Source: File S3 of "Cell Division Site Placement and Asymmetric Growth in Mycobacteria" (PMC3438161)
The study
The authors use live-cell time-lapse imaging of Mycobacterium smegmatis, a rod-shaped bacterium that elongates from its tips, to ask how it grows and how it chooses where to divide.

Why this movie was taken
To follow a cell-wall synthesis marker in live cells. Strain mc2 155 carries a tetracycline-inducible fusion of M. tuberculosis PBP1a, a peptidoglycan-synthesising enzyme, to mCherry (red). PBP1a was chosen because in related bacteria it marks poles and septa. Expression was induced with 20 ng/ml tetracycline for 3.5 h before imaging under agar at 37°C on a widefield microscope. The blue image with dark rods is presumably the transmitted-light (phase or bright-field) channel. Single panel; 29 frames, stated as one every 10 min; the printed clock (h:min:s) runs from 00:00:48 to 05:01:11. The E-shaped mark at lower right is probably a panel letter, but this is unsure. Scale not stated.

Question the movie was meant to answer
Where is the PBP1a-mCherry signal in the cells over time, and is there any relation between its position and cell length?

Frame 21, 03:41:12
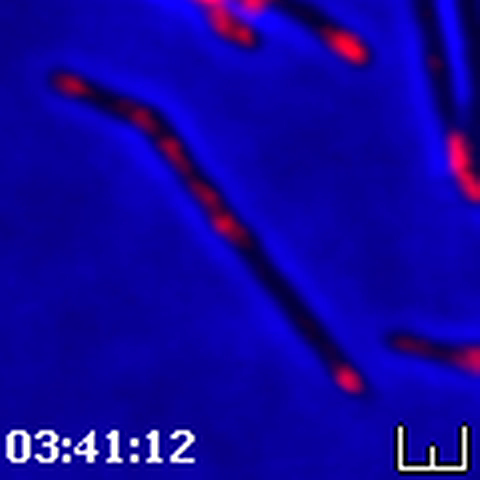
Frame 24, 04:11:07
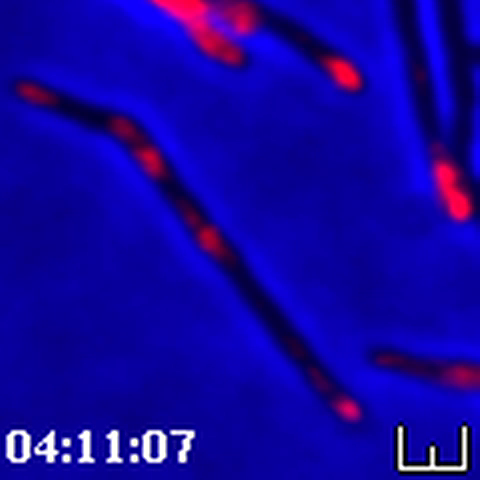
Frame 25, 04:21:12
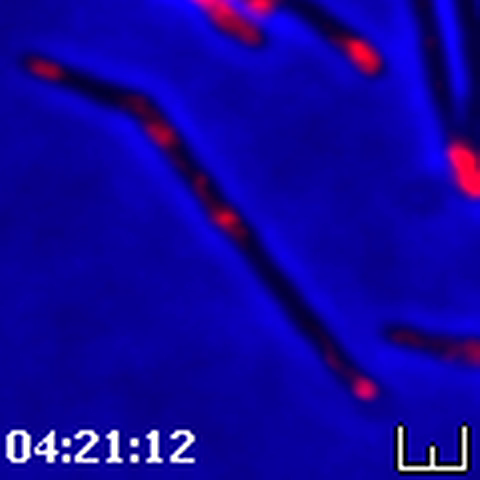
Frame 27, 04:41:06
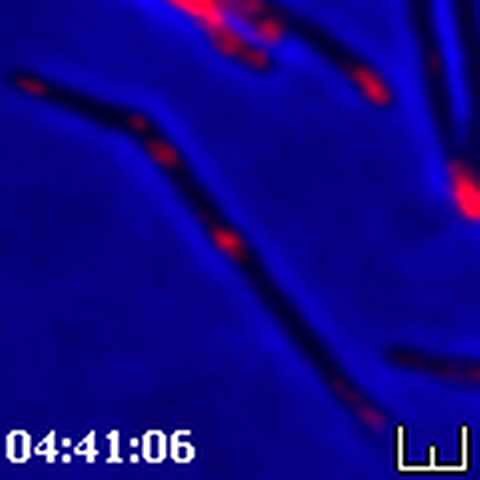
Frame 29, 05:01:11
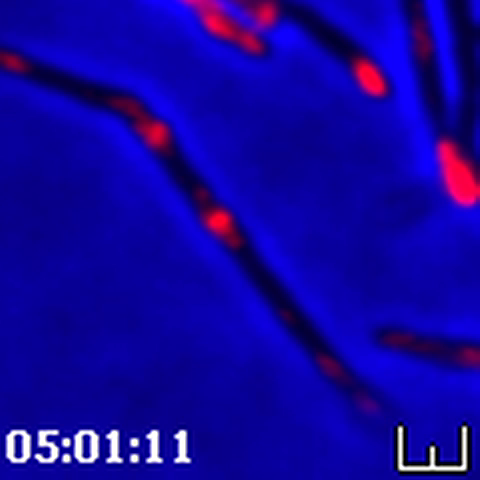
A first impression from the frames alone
Mid-cell focus separates from two bend-side patches that keep their own spacing, as if wall is added or the focus slides inside supposedly inert side wall. Two PBP1a patches sit near the bend, one at it and one just past it. By eye, their mutual distance stays roughly constant from 03:41 to 05:01. Both end up about 10-15% farther from the mid-cell focus, and most of this gain is reached by about 04:21-04:41. The notes called this spacing almost unchanged and attributed one step to enzyme shifting within a patch. The gain builds over several frames, and the focus keeps the same shape (bright core with a tail pointing away from the bend), so a one-off shift of the brightest point explains it poorly. The move does not re-centre the focus, which drifts further past the midpoint as measured from the bend-side pole. Possible causes are limited wall insertion next to mid-cell, slow migration of the PBP1a zone along the membrane, or slight straightening or tilting of the cell. Polar growth alone does not predict it. Distances are estimates from contact sheets.

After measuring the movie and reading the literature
Bacterial wall lengthens near an internal enzyme patch
In one cell of a bacterium thought to lengthen only at its tips, about 0.4 micrometres of side wall appears to be added near an off-centre patch of wall-building enzyme, carrying the mid-cell spot along; a second cell also lengthens internally, but where is less certain.

First, what is missing. There is no pulse-chase label, no uninduced control and no z-stack, so neither the cause nor local tilt can be settled. The clean result rests on one cell.

Mycobacteria are held to lengthen at their tips, with old side wall inert. The first reader saw a mid-cell PBP1a focus move away from two patches near a bend and asked whether wall was added or the focus slid.

The separation is real. The distance from the second bend-side patch (P2) to the focus rises from 93 to 107 px, about 0.4 µm, by midline tracking, and from 92 to 108 px by Gaussian fits; the edges and centroid of the focus move too. P2 keeps its distance from the bend, but the spacing of the two bend-side patches is only roughly constant.

Small width variations in the transmitted-light outline served as wall landmarks. While the cell elongated over frames 12-20, they held to 1.5-1.9 px. By frames 25-29, wall beyond P2, on both sides of the focus, had moved 12-15 px from the bend, and bend-side wall had not [24]. The displacement steps around P2 [19]. In this cell the focus rides with its wall, and the wall beside it adds at most a few px. Wall therefore seems to be added, as the reader suspected, but near the secondary patch rather than at mid-cell.

Of the three other movies, one partly agrees. In File S1 the wall between a bend and a distal landmark lengthens by 38-42 px, while secondary PBP1a patches appear at about frames 28-29 [33]. But the focus there moved less than the wall on both sides, one search reached its limit, the shift began before the patch was clear, and the cell was starting to pinch [30, 33]. It supports internal lengthening better than its location. File S2 shows no clear lengthening [29]; File S4 could not be tested [25].

Against the reading in the main cell: most of the landmark shift comes within 20 min, windows over P2 and the focus match poorly, the outline near P2 remodels, and the lower tip blurs [18, 19, 24].

The source paper attributes elongation to the tips and does not discuss these late patches [11, 12, 14, 15]. Others found sidewall synthesis without expansion [31] and immobile surface features [26, 34]. Excess PonA1 makes ectopic poles in this species [35], so induced PBP1a may itself be the cause. I found no report of in-line lengthening at such a patch. That the patches mark the next division sites is inference. A pulse-chase in induced and uninduced cells would decide.

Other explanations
1. Focus slides along the membrane: predicts fixed landmarks; they move with it in the main cell [24]. About 5% there. In S1 the focus does shift relative to landmarks [33], so sliding or tracking error is open in that cell.
2. Wall added beside the mid-cell focus: displacement just before (+10 to +12) and after it (+13 to +15) nearly equal [19, 24]; at most a few px. About 7% as the main cause.
3. Brightest-point shift: edges and centroid move too [13]. About 2%.
4. Tilt or straightening: would stretch distal spacings, which hold; only a segment of about 40 px lengthens [19]. But the lower tip blurs late [18], the change is step-like, and the authors note growth in z [14]. About 10%.
5. Landmark or bend mis-tracking as the outline near P2 remodels (bulge by frame 29) [18, 19]. About 16%. Three separate windows agree, but all share one bend anchor and one midline.
Within the preferred reading, three causes cannot be separated: pre-septal insertion at a next division site; an ectopic zone caused by induced PBP1a; or insertion inside daughters whose cytokinesis is complete but not yet visible.

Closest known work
Nearest opened: PMC4483258 (Kieser 2015, passages read [35]): overproduced PonA1 (PBP1a) makes ectopic growth poles in M. smegmatis. Same enzyme and growth away from the normal poles; differs in showing ectopic poles and bulges, not in-line lengthening of the rod. What is left as new is in-line lengthening at an internal PBP1a patch, in one cell.
PMC6191288 (García-Heredia 2018, passages read [31]): sidewall peptidoglycan synthesis, but 15 min pulse-chase expansion confined to the poles; expansion below detection not excluded.
PMC6978421 (Hannebelle 2020, passages read [26, 34]): surface features, and bends or constrictions in phase contrast, used as fixed fiducials outside the polar zones. Same landmark logic; finds them immobile.
PMC3438161 (source, opened): same movies, growth attributed to the tips.
PMC6269477 (abstract only [38]): preseptal peptidoglycan synthesis with PBP1A/1B in E. coli, an analogy.
PMC5430687 (abstract only [20]): lateral branching in an amidase mutant.

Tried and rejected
- File S1 aligned on its focus: too noisy, jumps of about 20 px [29]; realigned on the bend [33]. There the focus did not follow the wall fully, window 145-205 was unusable, the 45-90 search hit its 25 px limit, frames 27 and 36 were unreliable.
- File S2: outer windows at frame 27 -5 and 0 px; frame-to-frame scatter as large; no trend [29]. After frame 27 the outline merges with a neighbour [23].
- File S4: focus and outline unstable in a short cell [25].
- Blue centre-line brightness: too featureless as a landmark [13].
- Gaussian fit failed at frame 19 [13]. First displacement script crashed [17]; rerun [19].
- Alternative bend definitions drift by a few px in opposite directions [17].

